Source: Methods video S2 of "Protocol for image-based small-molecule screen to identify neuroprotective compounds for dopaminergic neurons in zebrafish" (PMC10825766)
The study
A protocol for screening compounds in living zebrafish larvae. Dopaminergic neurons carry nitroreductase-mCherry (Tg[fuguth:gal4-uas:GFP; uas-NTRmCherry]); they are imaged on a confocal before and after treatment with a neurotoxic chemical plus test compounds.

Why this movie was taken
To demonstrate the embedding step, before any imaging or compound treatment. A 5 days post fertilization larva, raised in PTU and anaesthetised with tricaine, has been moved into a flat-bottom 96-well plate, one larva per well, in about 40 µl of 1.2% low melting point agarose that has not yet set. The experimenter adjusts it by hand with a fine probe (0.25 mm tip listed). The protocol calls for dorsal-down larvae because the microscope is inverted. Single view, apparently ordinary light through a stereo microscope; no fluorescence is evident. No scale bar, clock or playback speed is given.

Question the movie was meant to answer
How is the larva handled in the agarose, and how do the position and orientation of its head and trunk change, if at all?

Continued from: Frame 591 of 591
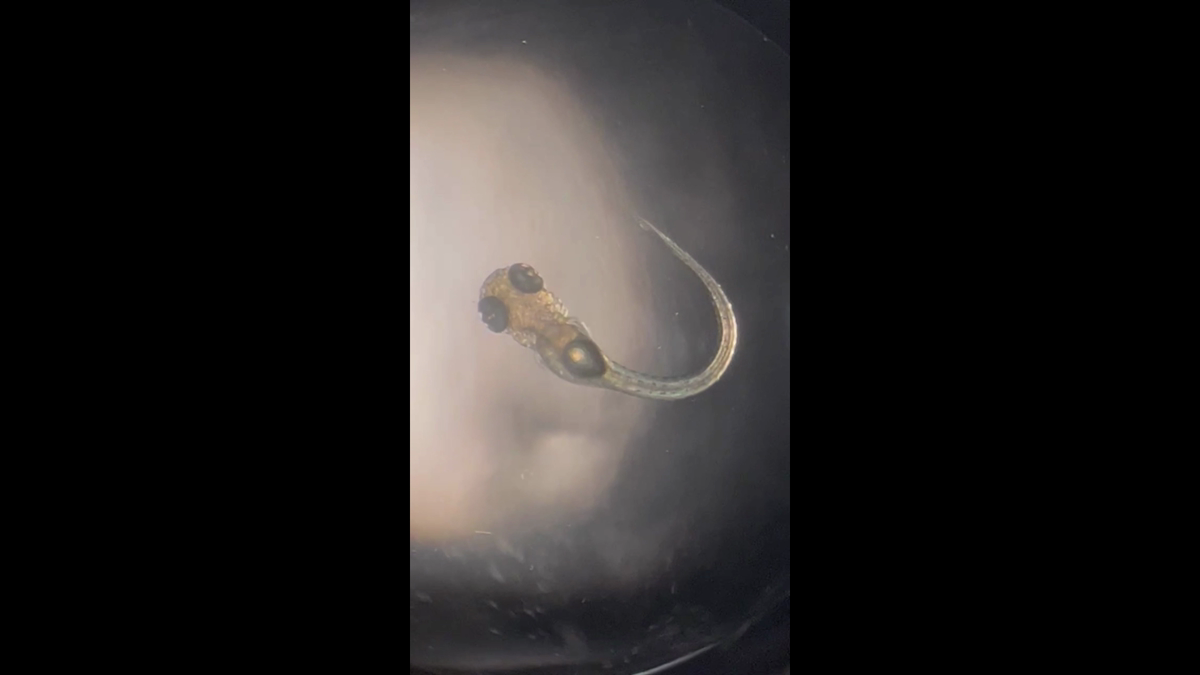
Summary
A 5-day zebrafish larva lies in low-melt agarose under tricaine, which blocks voltage-gated sodium channels, mainly in neurons at usual doses, so muscle rests because its nerves are silent (PMC4121177). The movie has no clock, so times are frame numbers. From frames 1 to 161 the larva holds a deep tail curve, with no flick or trunk bend. By frame 215 a probe has entered agarose that is evidently still fluid, and the limp larva moves with it. Between frames 219 and 293 the head turns by about 40° toward the tail's side and the head and trunk roll toward level. The turn peaks near frame 316 and stands roughly 50° from the start at frame 361, while the tail folds locally near the probe. By frame 402 the head has swung back and the trunk has rolled past level. As the probe withdraws, before frame 511, the trunk shifts after it and the tail settles into a smooth curve, probably through notochord recoil and agarose flow. From frames 511 to 591 the pose holds. No movement looks self-generated, consistent with anaesthesia, although direct contact, heartbeat and setting of the agarose cannot be judged.

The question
The movie answers this partly. Handling is clear: the probe works beside the trunk and around the tail, and the larva follows passively (frames 215–511). Captions advise avoiding direct contact, but glare hides whether that was achieved. The head's net turn is just over 30° in the plane of the well (compare frames 1 and 591), after larger temporary turns. The tail stays strongly curved. The body also rolled: the eyes end about 15% farther apart at unchanged eye length, which fits a head that began tilted by roughly 30° and ended near level, and the gut and tail fin changed sides and aspect. Both eyes remain paired, which fits dorsal up or dorsal down, so the target orientation is not shown.

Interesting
First, the tail returns to a curve of the same handedness after the body has rolled. At frame 1 the gut lies inside the curve and the tail fin shows its broad face; at frame 591 the gut lies outside it and the fin is edge-on. The bend therefore probably runs through a different plane of the body, which argues against a fixed curvature and for support by the agarose. I am moderately confident. Releasing the larva into water under anaesthesia, then letting it recover and swim, would test it; a fixed bend would persist.

Second, the trunk's gut crossed to the other side at frames 383–396 while eye spacing hardly changed, implying twist between head and trunk. For brain imaging the head is what must be level, since a side-lying larva's eyes hide the brain (PMC5061318). I am moderately confident, though gut position and viewing angle could mislead. A simultaneous side view or confocal stack would test it, and would reveal which surface faces down.

Third, the eyes stay dark and flecks line the tail despite PTU. Melanin made before treatment, incomplete inhibition, or melanin made after PTU is removed could explain this; earlier work with this line gave PTU for only 48 hours (PMC5061318). Light-blocking iridophores could add to it. I am unsure which. Reflected-light imaging, melanin measurement and varied PTU timing would distinguish them.

